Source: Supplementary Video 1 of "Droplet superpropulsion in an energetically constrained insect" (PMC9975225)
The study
The authors film how sharpshooters, millimetre-scale insects that feed only on plant xylem sap, get rid of their large volume of watery waste. They combine high-speed imaging with mechanical models, fluid simulations and energy estimates.

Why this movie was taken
It appears to be a compilation of labelled segments, so the view, speed and scale change between them. It opens with a glassy-winged sharpshooter (Homalodisca vitripennis) on a plant stem, in real time, scale bar 2 mm; an arrow points near the upper end of the insect. It ends with two grayscale high-speed panels: left, Control (4484 fps); right, Hairless (5287 fps), in which the tips of the hairs (sensilla) at the apex of the anal stylus were trimmed. The anal stylus is the small projection on which the excreted fluid collects. There are no fluorescent markers. The content of the middle segments is not certain; the text also cites this video for vibrational mating calls during excretion. No elapsed-time clock is visible in the two frames seen.

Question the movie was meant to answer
How do the stylus and the excreted fluid move and change shape during excretion, and does trimming the hairs make a difference?

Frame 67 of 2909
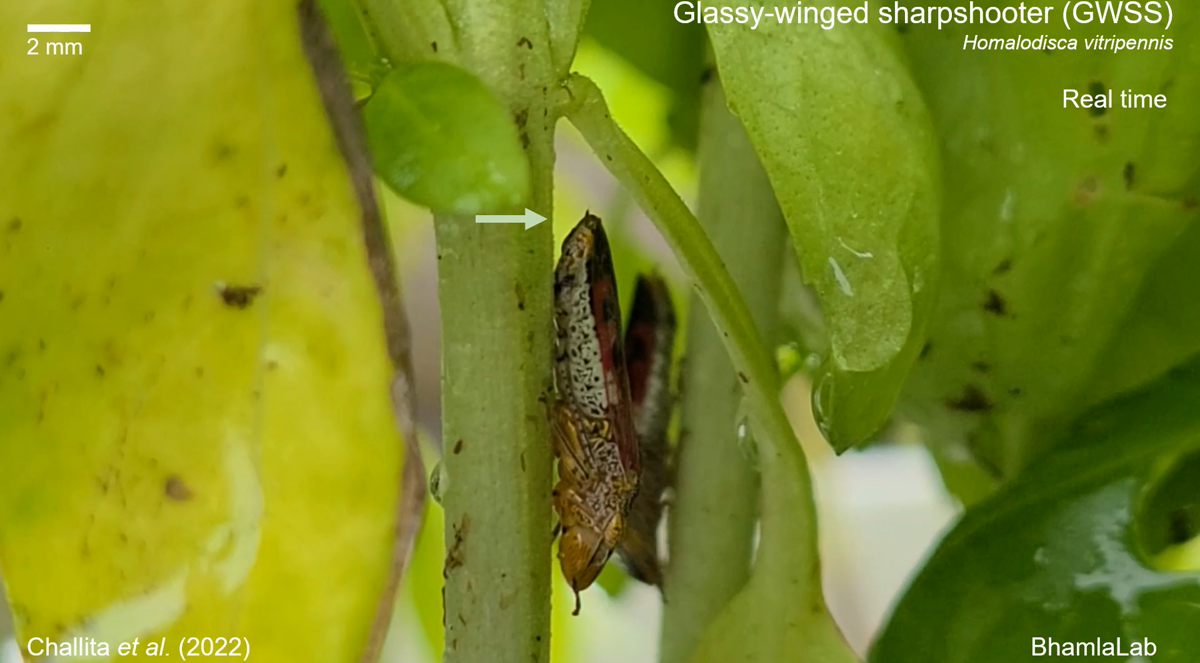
The glassy-winged sharpshooter is probably feeding here, clinging head-down along a plant stem with its abdomen tip raised clear of the surface. I infer feeding from posture, because its mouthparts cannot be resolved. Behind it sits what looks like a second sharpshooter, mostly hidden, showing dark reddish wings.

From other work, these insects pierce the xylem and pull sap up with a muscular pump in the head, against the tension in the vessels. Xylem sap is almost all water with very few nutrients, so the insect must process many times its body weight each day. A filter chamber, where foregut and hindgut lie close together, shunts most of the water past the absorptive midgut to the hindgut, and it leaves at the anus almost continuously. At this body size surface tension matters more than gravity, so a drop tends to cling to the cuticle. The anal stylus, a small hair-tipped projection, has to get it off.

The arrow marks that end of the abdomen, where I can see no drop, so the insect is either between ejections or releasing drops too small and fast for real-time video. The high-speed panels will test how stylus and drop move together, and whether trimming the hair tips alters this.

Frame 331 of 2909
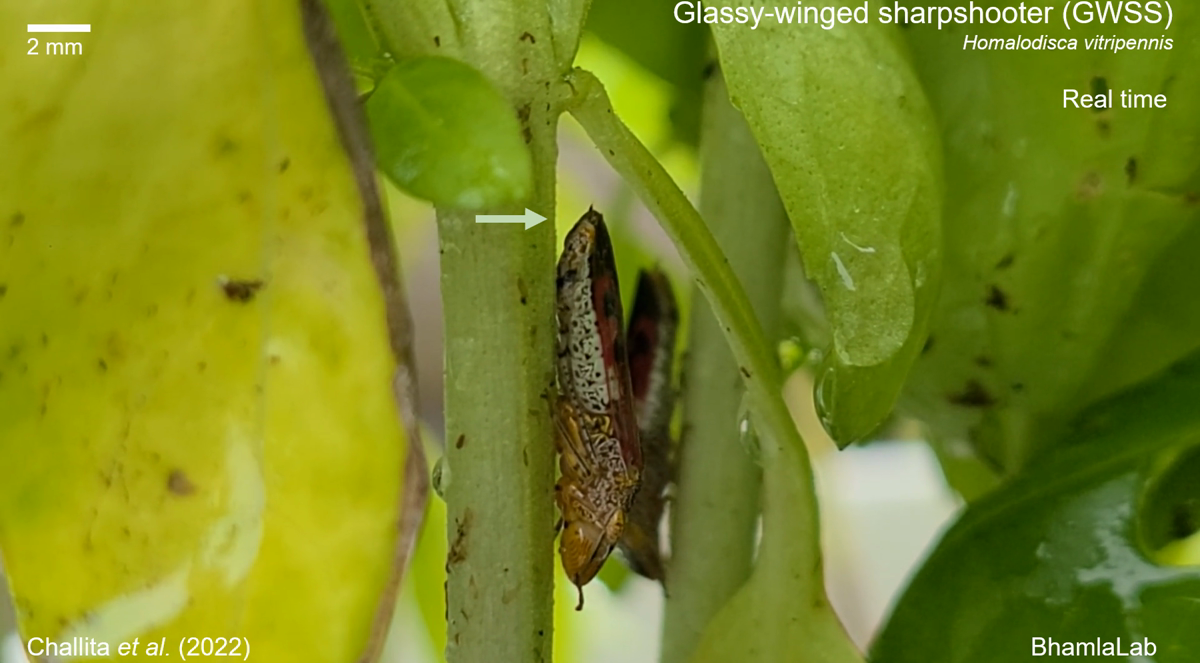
The sharpshooter sheds at least three separate drops in this interval, so excretion is a repeating cycle that real-time video only catches in glimpses. The abdomen tip is bare, then carries a nearly round drop about 0.75 mm across, then is bare again within ten frames, with a faint blurred streak beside it that is probably the drop in flight. Two smaller, still filling beads follow at intervals of about 30 frames, roughly one second if playback is near 30 frames per second. Each sits at the tip on the side facing the stem and is gone within five frames. This supports the "between ejections" reading of the bare tip. Later drops may have come and gone too fast to catch.

Underneath, the hindgut is probably pushing out water in small regular batches, each held by surface tension until the anal stylus gets rid of it. The speed of removal fits a throw better than dripping, though the release itself is not resolved. The blurred second sharpshooter behind briefly carries pale blobs at its own tip, so it is probably excreting too.

The legs and body hold their posture throughout, so excretion needs no whole-body movement and is compatible with continued feeding, which I still only infer.

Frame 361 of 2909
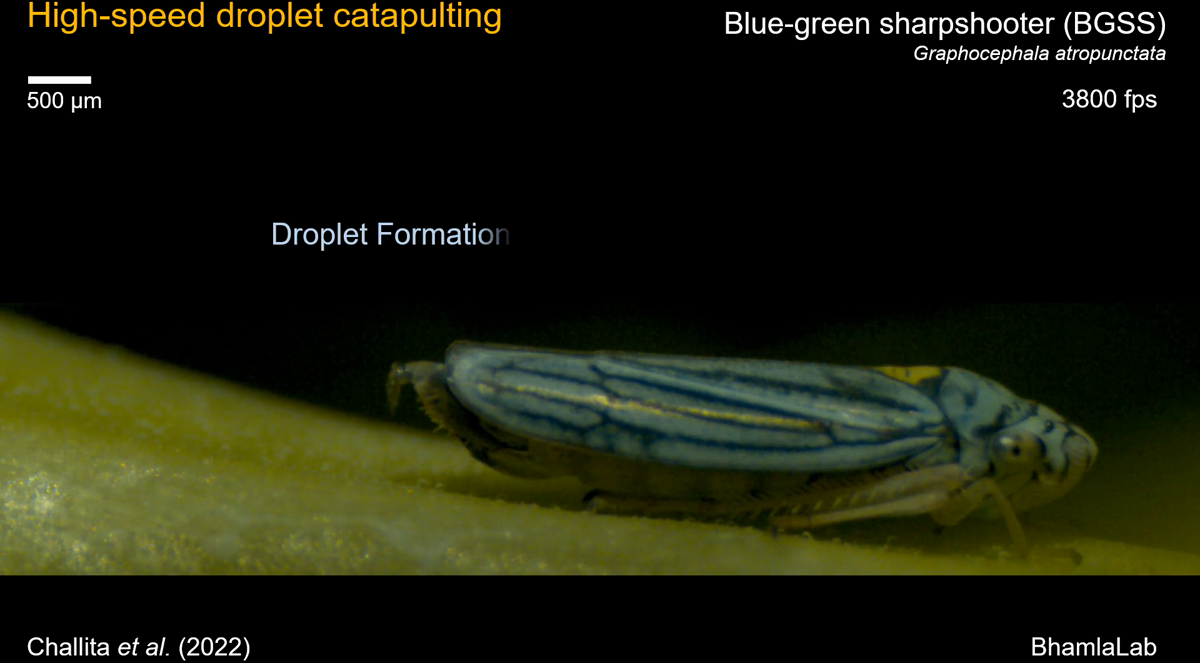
A different sharpshooter now takes over: the blue-green species, *Graphocephala atropunctata*, filmed at 3800 fps, so this does not continue the glassy-winged insect's ejection cycle. Its anal stylus turns toward the body before any water appears. It starts out angled backward and down behind the folded wings and, pivoting near its base, swings roughly 25° until it hangs almost perpendicular to the body axis. No drop is visible yet, although the caption introduces droplet formation.

Underneath, the hindgut is probably about to push water out at the stylus base. In the authors' description of the cycle, the stylus turns from its neutral position to make room for the growing drop, and this swing fits that first step: space is cleared ahead of the fluid rather than by the fluid pushing the stylus aside. Muscle at the base is the likely driver, though it cannot be seen. If each movie frame is one camera frame, the swing takes about 7 ms. The body and legs stay planted, so the movement is confined to the abdomen tip.

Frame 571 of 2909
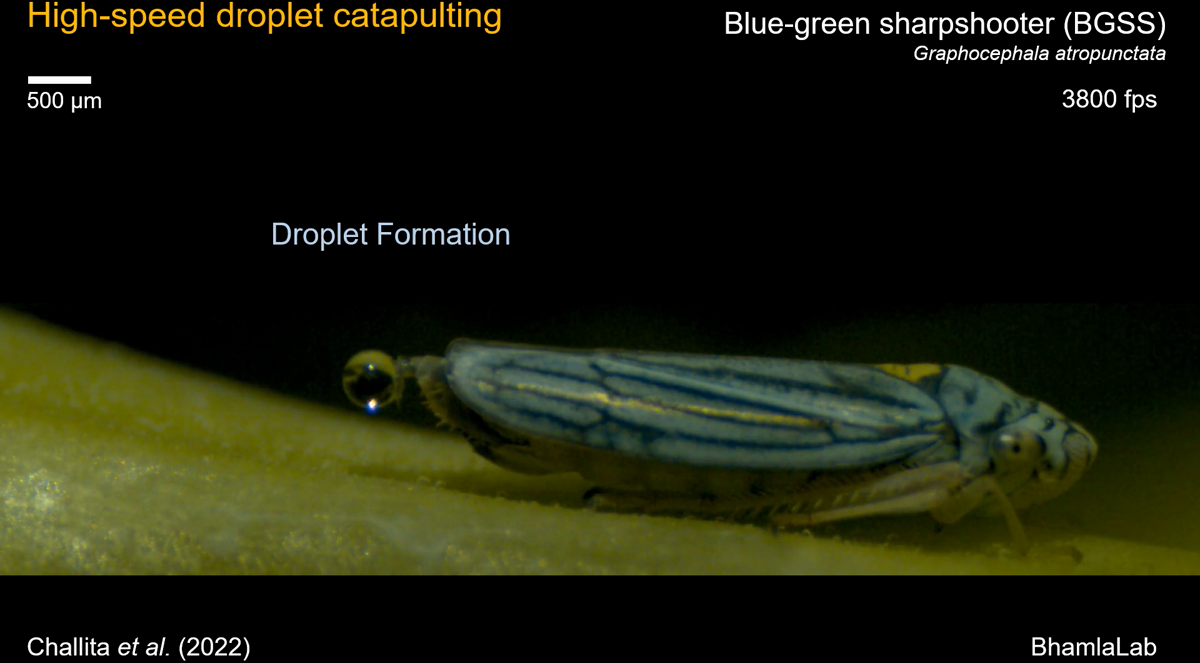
The sharpshooter is filling a drop: its hindgut is pushing out water, which collects on the anal stylus as one growing bead. The bead appears almost at once, is about 0.28 mm across early on and reaches 0.48 mm, so its volume rises about fivefold between those points, from roughly 12 to 57 nl if spherical. Equal times add nearly equal volumes for most of this growth, which fits steady outflow rather than separate spurts; toward the end the gain falls by about a third. Muscle contractions cannot be seen. At one camera frame per movie frame, the whole interval takes about 55 ms.

The bead sits on the stylus's outer side, away from the body, and stays almost round without sagging. Surface tension therefore dominates its weight, and waiting for the drop to fall would be ineffective at this size. The stylus remains bent between drop and body, holding the space it had already opened.

The drop has not visibly flattened or been thrown, so any loading of the stylus for ejection is still to come.

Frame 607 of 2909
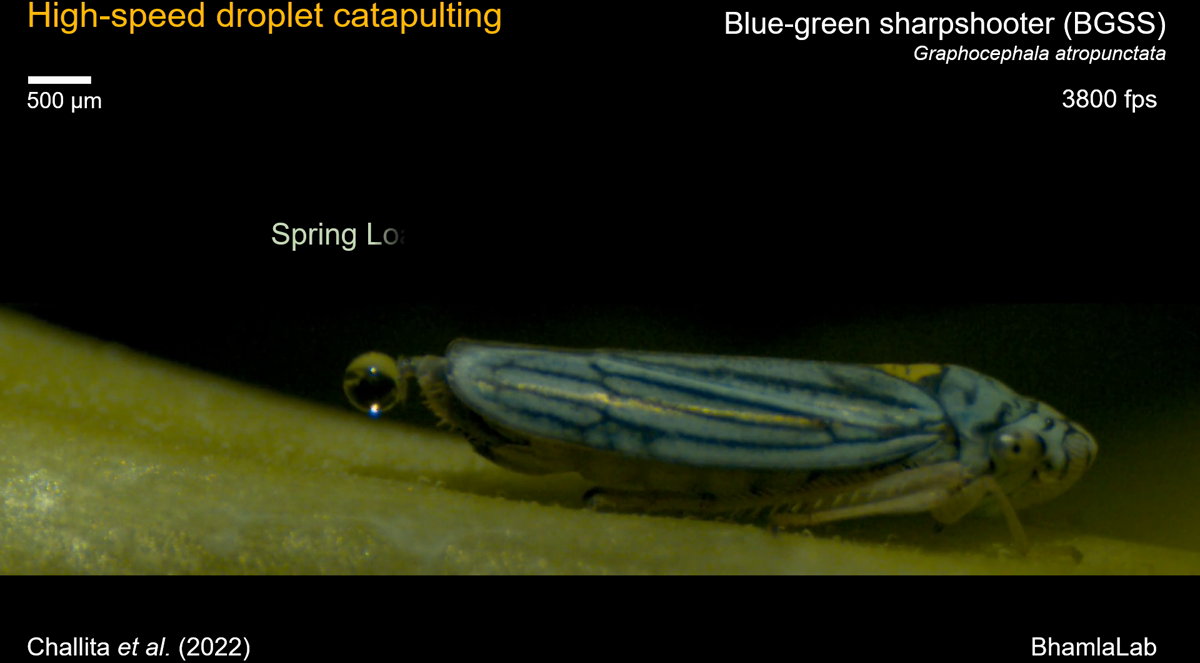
The sharpshooter now passes from filling to loading. While the drop is still being topped up, it starts to shift as a unit, about 30 µm toward the body and plant, most of it in the second half of this interval. Growth alone would push the drop outward, so the stylus beneath it must be turning further closed. This agrees with the caption, which now announces loading.

The bead widens only about 3%, to 0.49 mm (roughly 62 nl if spherical), over about 9 ms at one camera frame per movie frame. A larger sphere gains diameter more slowly for the same inflow, but the volume gained, under 10%, is only about half of what the earlier filling rate predicts. The hindgut's delivery is therefore probably tapering as loading begins.

The drop stays round and attached, so I see no flattening that would show extra surface energy being stored. Muscles are probably tensing against elastic cuticle at the stylus base, but that is hidden here. The still body and legs suggest that any force is confined to the abdomen tip.

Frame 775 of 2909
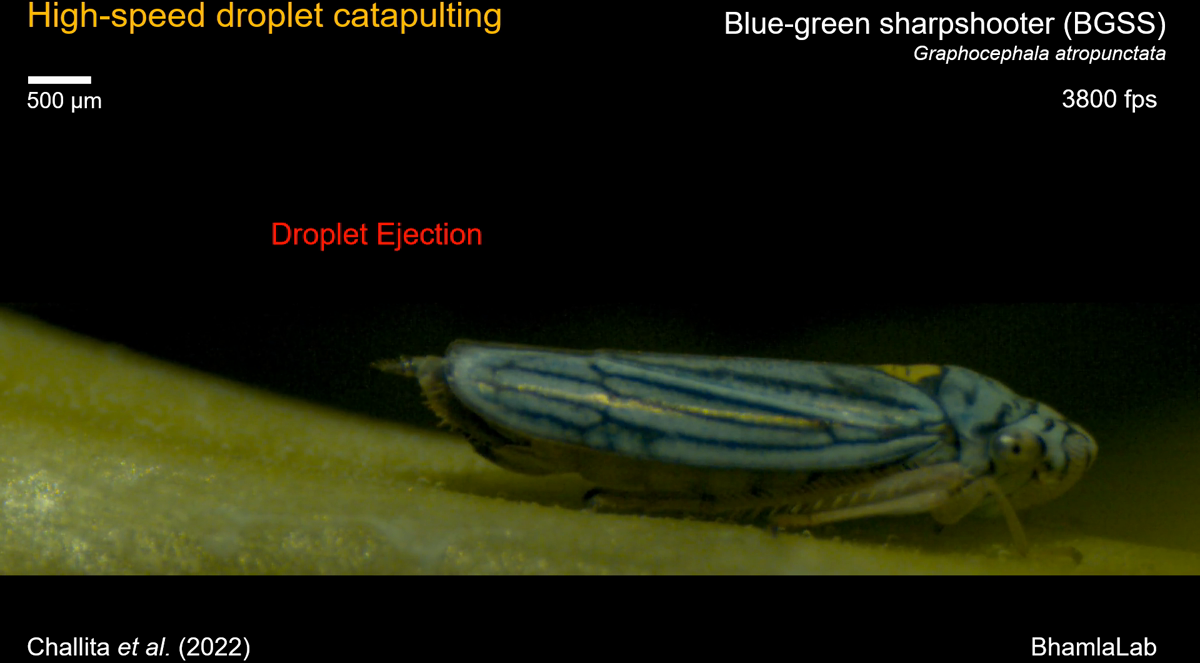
The sharpshooter loads and then throws its drop, and the drop is seen in free flight. First the stylus carries the drop about 60 µm further toward the body and plant, then holds it nearly still, while filling fades to a final width of 0.51 mm (about 69 nl if spherical). Turning comes first and a pause follows, as expected if muscle loads the stylus and something holds it.

Then, within five movie frames (about 1.3 ms if none were skipped), the drop is in the air, its centre more than 0.5 mm from where it sat and roughly 0.2 mm clear of the stylus tip. The stylus now points straight back, swung out from its bent posture. Gravity would move a drop only about 10 µm in 1.3 ms, and this motion is backward, so it is active ejection, not dripping. Slow loading and fast release suggest elastic cuticle strained by muscle and freed by a latch-like release, though neither is visible.

The flying drop is about 1.2 times longer along its path than across it, so it probably deformed on launch, although motion blur may add to this. No drop remains on the stylus, so surface tension was overcome cleanly. The stylus then stays extended to the end of the clip, about 20 ms on the same timing, with no refilling.

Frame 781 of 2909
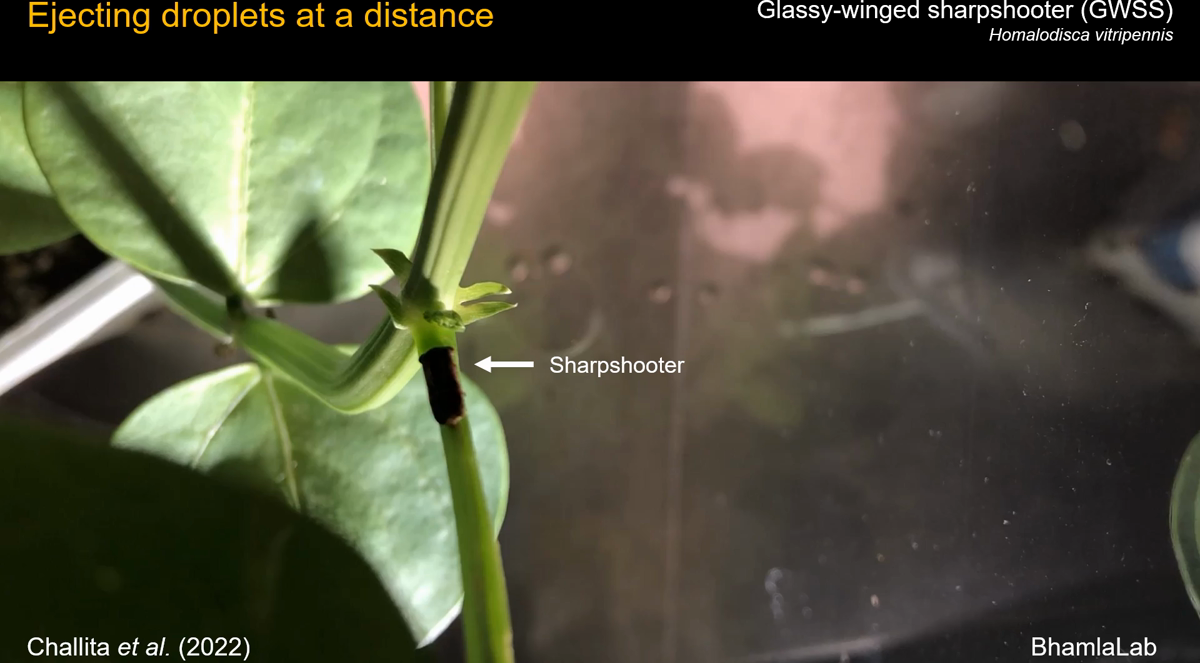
The view moves to a glassy-winged sharpshooter on a whole plant, so this does not follow on from the blue-green insect's throw. The sharpshooter lies along the stem just below a leaf node and is probably drinking there, though its mouthparts and stylus are far too small to see. No drop in flight can be identified yet. The pale specks in the space beside the stem could be drops, or dust or dried marks on a surface behind.

Taking a typical adult length of about 12 mm from other work, the scene spans well over 10 cm, enough to follow where thrown drops go. That matters because clearing the stylus is only half the task: water landing nearby could wet the insect or its feeding site, and might leave chemical cues for predators or parasitoids. These benefits are proposals, not tested here. Meanwhile the hindgut is probably filling the next drop, unseen.

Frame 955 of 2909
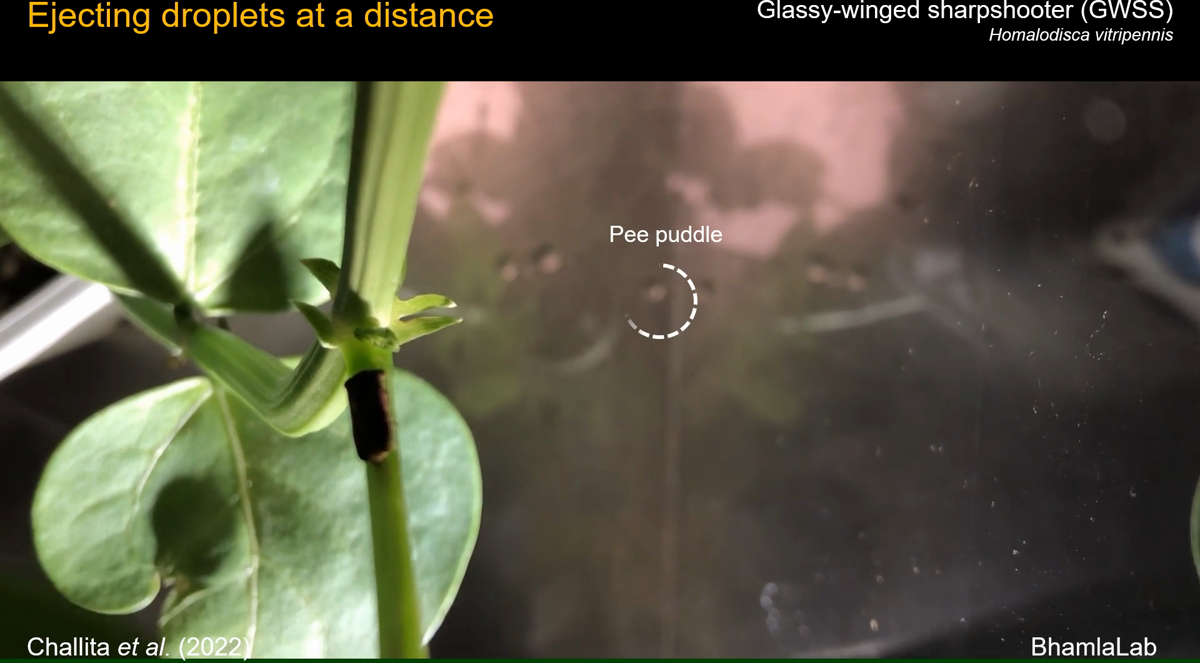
The glassy-winged sharpshooter keeps its place on the stem just below the node, which fits sustained xylem feeding, though no drop can be seen leaving it. The evidence for excretion is now indirect: a small blurred spot, captioned as a puddle of its waste, lies well off to the side of the stem. It was already present when this scene opened, so it records earlier throws, and I cannot say it grew. The plant shifts against it as the view changes, so it lies in a different plane, probably on a surface behind.

Taking the insect as about 12 mm long, the sideways gap is roughly 4 cm, several body lengths; the true distance is probably greater because depth is unknown. The spot seems a few millimetres wide, so if it is a puddle it probably merges many submillimetre drops. That would mean repeated throws along similar paths, as expected if a planted body holds the stylus at a constant angle. Attribution to this insect rests on the caption.

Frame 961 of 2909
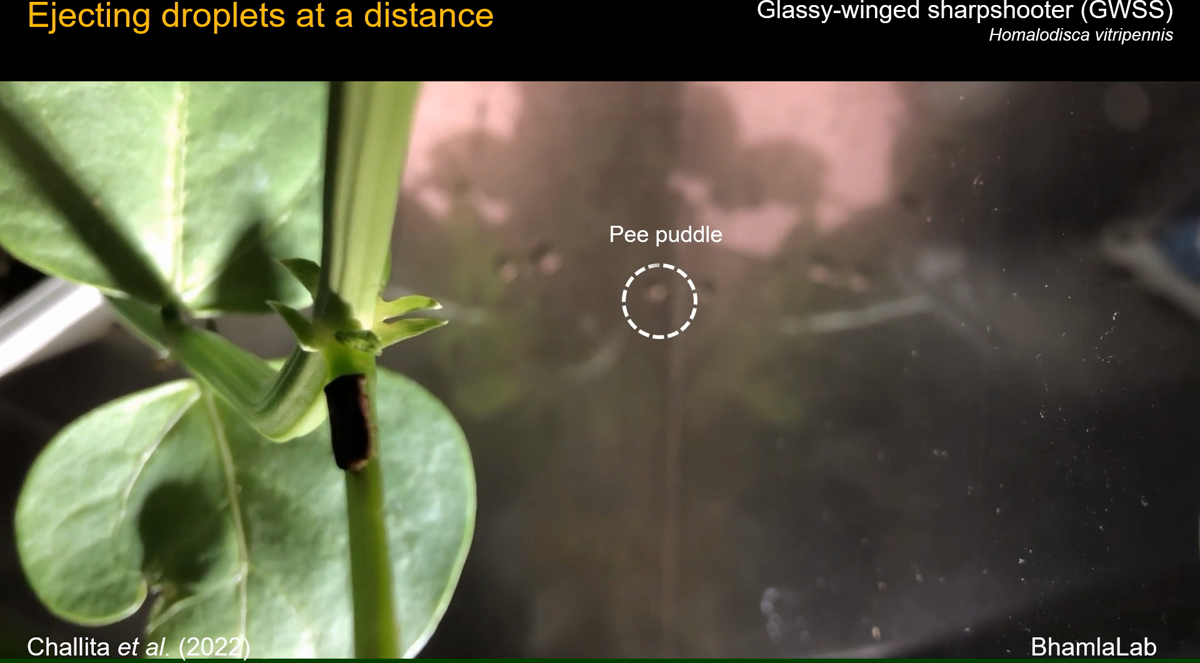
The sharpshooter does not visibly change over this brief interval (about 0.2 s if played in real time near 30 frames per second). It stays on the stem just below the node, with no drop seen leaving it and no detectable growth of the captioned puddle. That stillness fits continued feeding, with the hindgut probably refilling the stylus between throws, but a submillimetre drop in flight would also be missed at this scale.

The insect and stem shift together while the puddle stays put, so only the viewpoint moved. This strengthens the reading that the waste lies on a surface in another plane. It also means my 4 cm sideways gap depends on camera angle and should not be taken as a throwing range. Similar blurred spots lie on either side of the marked one; they may be other deposits or unrelated marks, so the spot's appearance alone cannot show where the insect's waste lands.

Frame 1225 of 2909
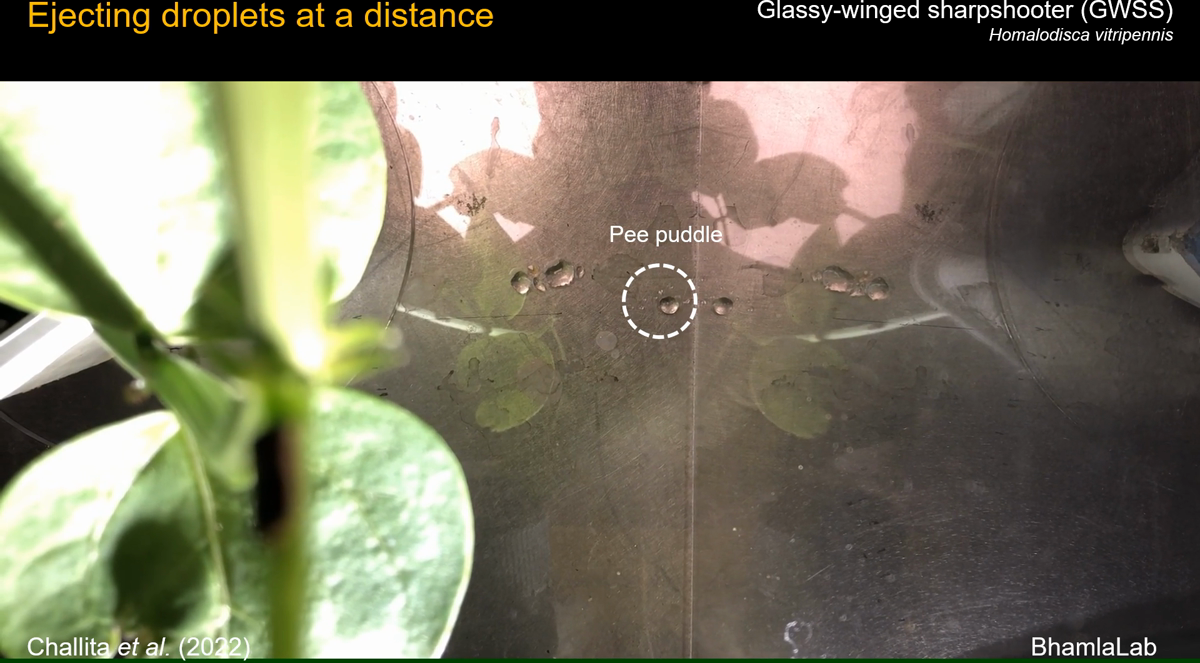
The sharpshooter's waste now shows up as standing water well away from its feeding site. When focus moves from the insect to the surface behind, the captioned puddle becomes a rounded, shiny bead, with larger beads nearby. So the spot is liquid, not a dried mark, and arriving excreta has probably outpaced evaporation.

With a body length of about 12 mm as scale, the bead is roughly 2.5 to 3 mm wide, or more if farther away. A hemisphere that size holds about 5 µl, equal to tens of drops like the one thrown earlier, although that came from the other species. Repeated throws probably merged here; several beads suggest that aim or perch varied, or that other insects contributed.

The beads pair up across a vertical seam, as do the leaves, so I correct my last note: some neighbouring spots are probably reflections.

The insect stays put. No drop is seen leaving or landing, and the bead does not measurably grow, so the throwing remains inferred.

